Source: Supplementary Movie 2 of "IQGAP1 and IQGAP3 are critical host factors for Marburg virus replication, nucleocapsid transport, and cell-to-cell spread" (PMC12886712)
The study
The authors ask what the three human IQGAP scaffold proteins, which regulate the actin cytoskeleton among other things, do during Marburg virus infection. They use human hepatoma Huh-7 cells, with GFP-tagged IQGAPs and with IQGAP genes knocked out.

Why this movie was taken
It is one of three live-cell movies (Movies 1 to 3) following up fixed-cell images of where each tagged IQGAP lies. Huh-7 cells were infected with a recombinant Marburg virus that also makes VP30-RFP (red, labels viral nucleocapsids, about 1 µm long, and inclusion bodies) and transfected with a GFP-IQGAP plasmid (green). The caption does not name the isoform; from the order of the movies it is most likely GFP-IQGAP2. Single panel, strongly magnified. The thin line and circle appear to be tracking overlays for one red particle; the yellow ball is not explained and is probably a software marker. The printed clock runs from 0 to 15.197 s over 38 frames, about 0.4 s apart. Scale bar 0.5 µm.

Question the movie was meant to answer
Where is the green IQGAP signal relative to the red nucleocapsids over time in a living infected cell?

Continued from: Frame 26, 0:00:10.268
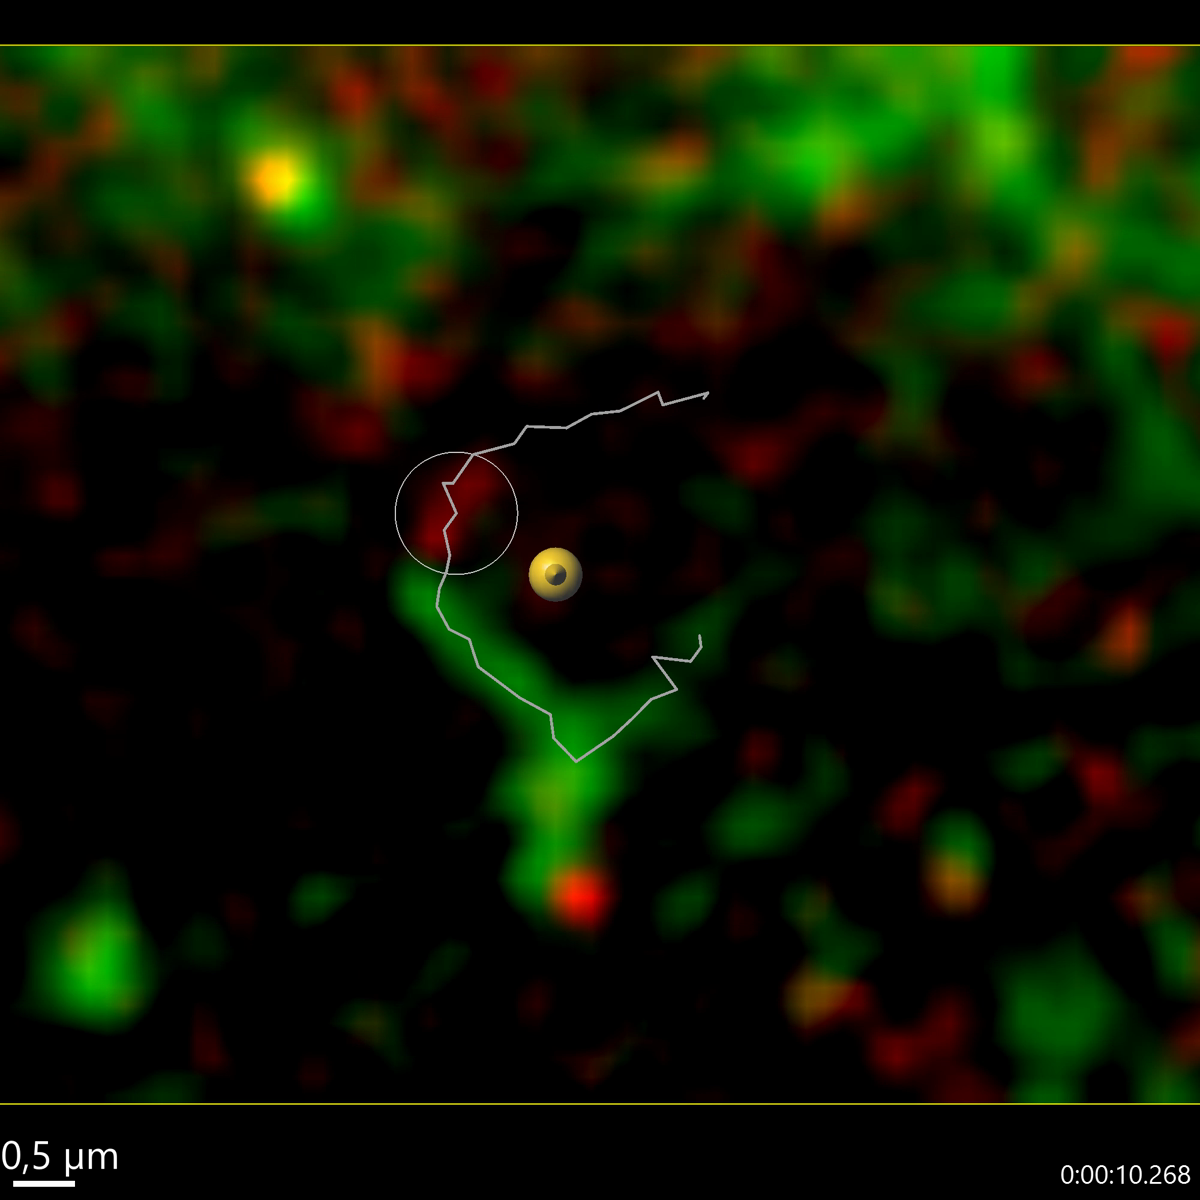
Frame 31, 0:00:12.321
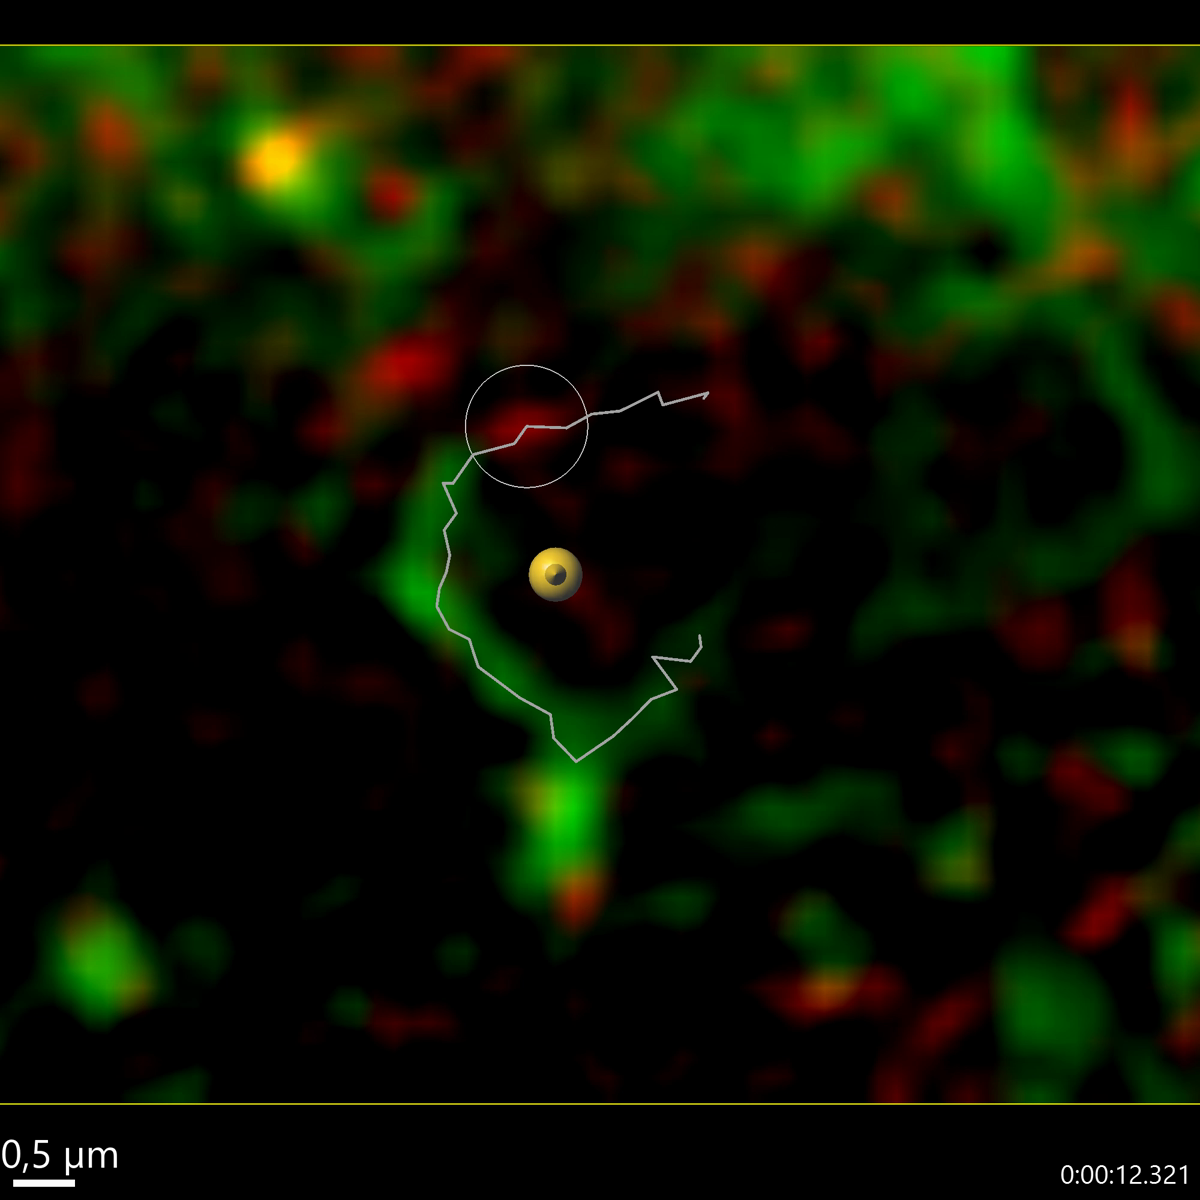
The IQGAP-containing tail behaves like a comet tail: older material stays put while new material appears behind the nucleocapsid. The broad, bright section that lay at the tail tip at 10.3 s is still in the same place at 12.3 s, and a thinner, fainter extension of nearly 1 µm has grown from it along the fresh path. IQGAP is therefore probably recruited to newly assembled actin near the particle's rear rather than dragged along with it.

The nucleocapsid slows at about 11 s, when VP30-RFP dims enough to make the position uncertain, then resumes at 0.4–0.8 µm/s. Its rod swings towards the inside of the curve while the tail stays on the outer side, as off-centre pushing would predict, though this doesn't prove steering. The front remains IQGAP-poor.

The oldest strand near the junction thins further, consistent with turnover. The VP30 body on the dense patch still hardly moves despite the bright IQGAP beside it, so contact alone remains insufficient for transport.

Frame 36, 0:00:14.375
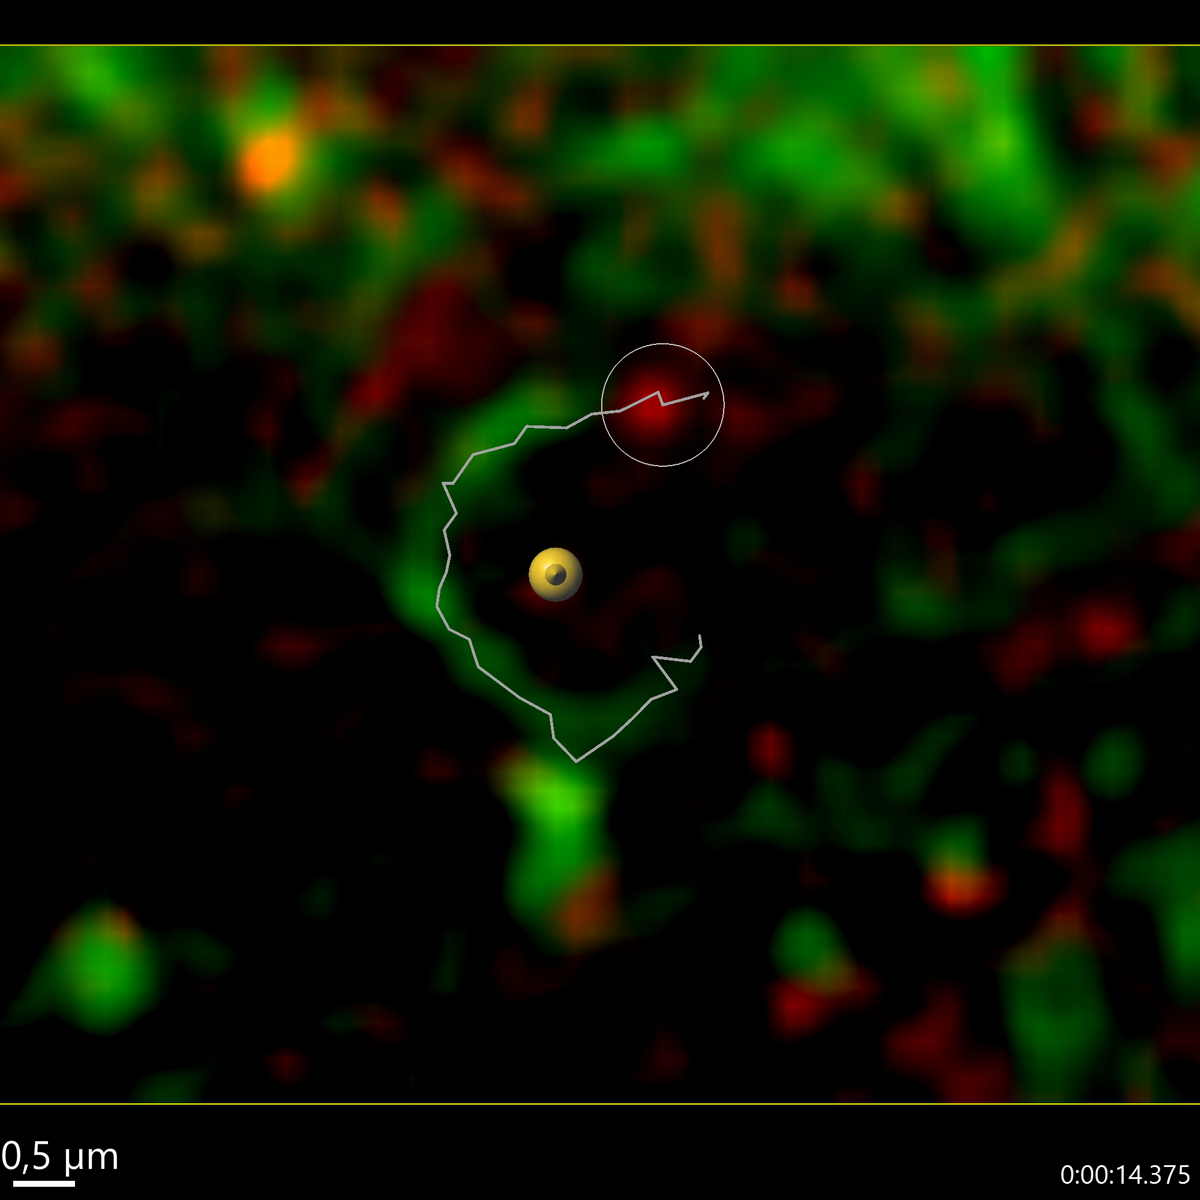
The nucleocapsid keeps moving and still deposits an IQGAP-containing tail behind it. It travels about 1.1 µm, mostly at 0.5–0.9 µm/s, then its centre advances only about 0.1 µm in the last 0.4 s. VP30-RFP changes there from a rod along the path to a compact spot, so tilting could explain part of that apparent stall.

The tail tip advances about 1 µm around the bend while the older curve holds its place, as expected if IQGAP joins new actin and stays on it. The gap to the particle's centre widens slightly to 0.7–0.8 µm, so IQGAP may bind shortly after actin assembles rather than sit on the nucleocapsid. The front remains IQGAP-poor.

The tail now spans nearly 4 µm. Its dim oldest part, passed about 8 s ago, implies persistence for several seconds, with tail length probably set by speed and actin turnover. The VP30 spots on the dense patch still do not travel.

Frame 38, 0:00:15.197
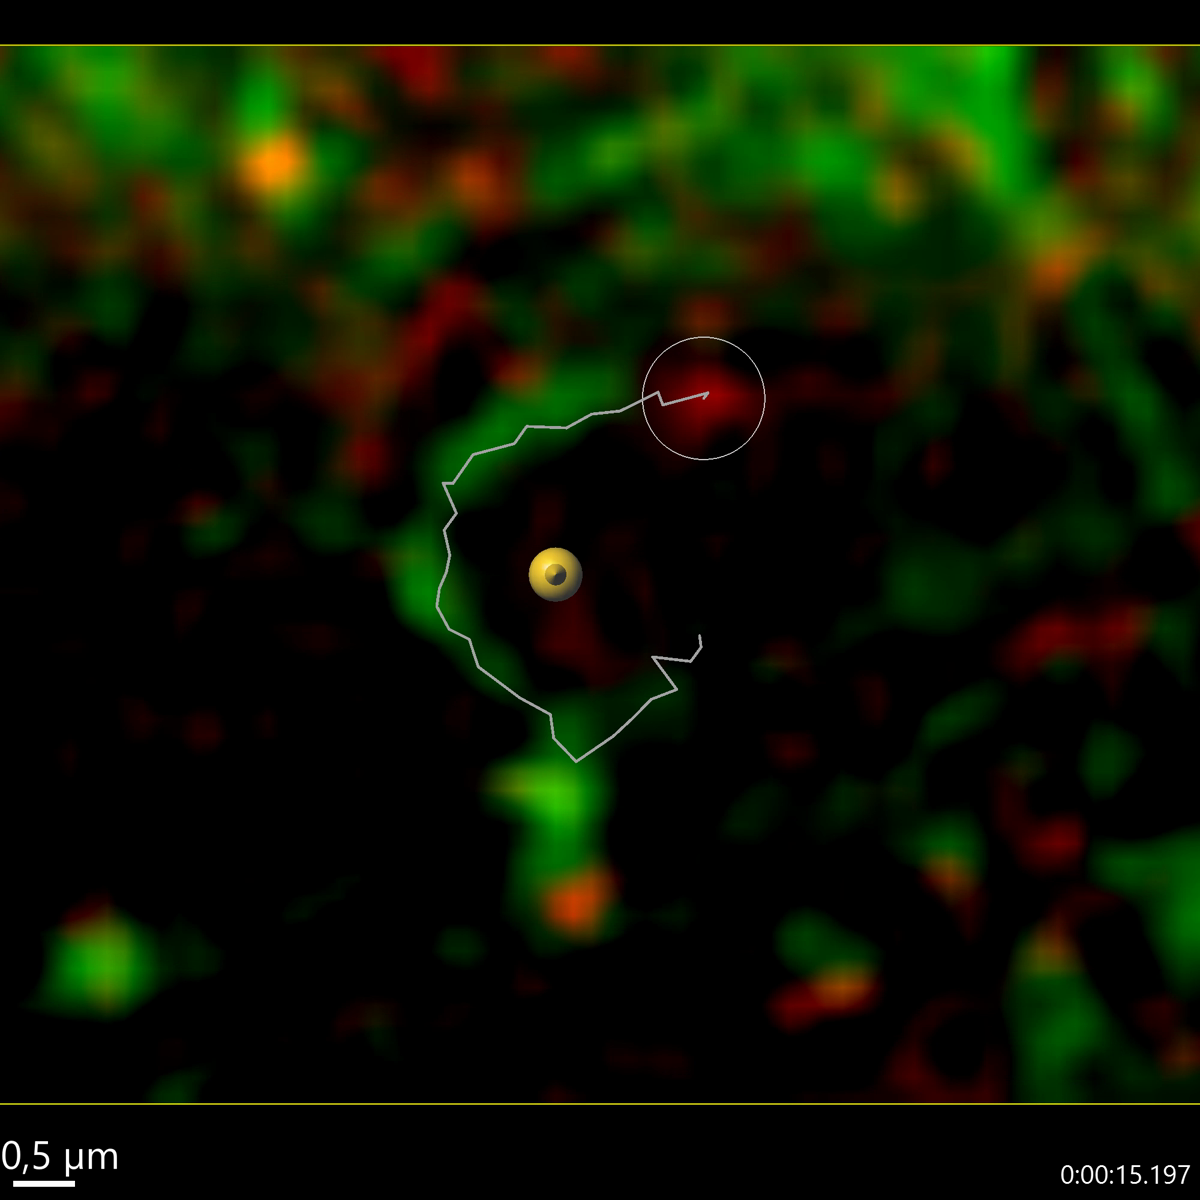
The nucleocapsid resumes moving and then slows, while its IQGAP-containing tail catches up. The VP30-RFP body advances nearly 0.4 µm in the first 0.4 s, so the apparent stall at 14.4 s was brief or largely due to tilting. Its centre then shifts by less than 0.1 µm while VP30-RFP stays about as bright and becomes slightly rounder, so it may be slowing or tilting again. The tail tip grows by about 0.4 µm, narrowing the gap from roughly 0.8 to 0.65 µm; this fits IQGAP joining new actin after a short delay, though the difference is small.

The older curve stays in place and thins near the junction. The oldest strand brightens slightly and fades again, but remains far below its brightness at 4–6 s, so focus or noise adds flicker to a real loss of IQGAP.

Over about 7 µm of path, but only 2 µm net displacement, IQGAP lies mainly behind the nucleocapsid, not on its body or front. This supports association with a probable actin tail, but doesn't show that IQGAP is needed for propulsion.

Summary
A Marburg virus nucleocapsid moves through the cytoplasm of this Huh-7 cell, leaving GFP-IQGAP behind it in a curved tail. Earlier work showed that actin polymerisation drives Marburg nucleocapsid transport, at about 0.4 µm/s in the cytoplasm (PMC6923871), so the tail is probably actin to which IQGAP binds, although actin is not labelled here. At 0 s the VP30-labelled nucleocapsid has no clear tail. It moves irregularly until about 2 s, then steadily. From about 2 s the end of a neighbouring IQGAP arch lengthens along its path, about half a micrometre behind it. The nucleocapsid slows, then turns sharply beside a dense IQGAP patch at about 4.5 s. From 6 to 15 s it travels in an arc, mostly at 0.4–0.9 µm/s, while the tail lengthens behind it. Older tail holds its place as new tail appears near the particle, so IQGAP is added locally rather than dragged along. The oldest tail loses half its IQGAP about 5–6 s after its peak. Bleaching and focus contribute, but other bright IQGAP structures lose much less, so turnover is likely. A second nucleocapsid probably moves off from the arch's other limb between about 4 and 8 s, also with an IQGAP strand behind it. The tracked particle's total path is about 7 µm, but net displacement only about 2 µm.

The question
GFP-IQGAP lies mainly behind the moving nucleocapsid, in a trailing tail, with little signal on its body or front. The movie answers this clearly for the one tracked particle from about 8 s; the second moving particle agrees but is less secure, so the answer is only partial for nucleocapsids in general. The best evidence is at 8.2 s, when a new arm follows the particle, and at 12.3 and 15.2 s, when the tail traces its curved route. From 2 to 4.1 s the strand already follows the particle, but the neighbouring arch and the lost track leave its origin ambiguous. Other VP30 bodies sit against IQGAP patches without travelling. The movie doesn't show direct binding, or that IQGAP is needed for movement, and the isoform is inferred.

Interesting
The tail lies partly on the outer side of the curve at 12.3 and 15.2 s, by 0.1–0.2 µm. Off-centre actin assembly might steer the nucleocapsid. Confidence is low, as the offset is below or near the resolution limit. Super-resolution imaging with labelled actin, comparing tail offset with path curvature across many particles, would test this.

Tail IQGAP stays in place, and its tip usually trails the particle's centre by 0.5–0.8 µm, more than half a rod length at times. IQGAP may bind just after actin assembles and leave as actin disassembles. I am fairly confident of the local deposition, less so of the delay. Faster two-colour imaging of actin and IQGAP, photobleaching of the tail, and actin-binding mutants would test it.

A VP30 body stays attached to the dense IQGAP patch for the whole movie. It may be a stalled or tethered nucleocapsid, or a small inclusion. The association is clear, its nature uncertain. Longer 3D tracking in control and IQGAP-knockout cells would show whether such bodies are released.

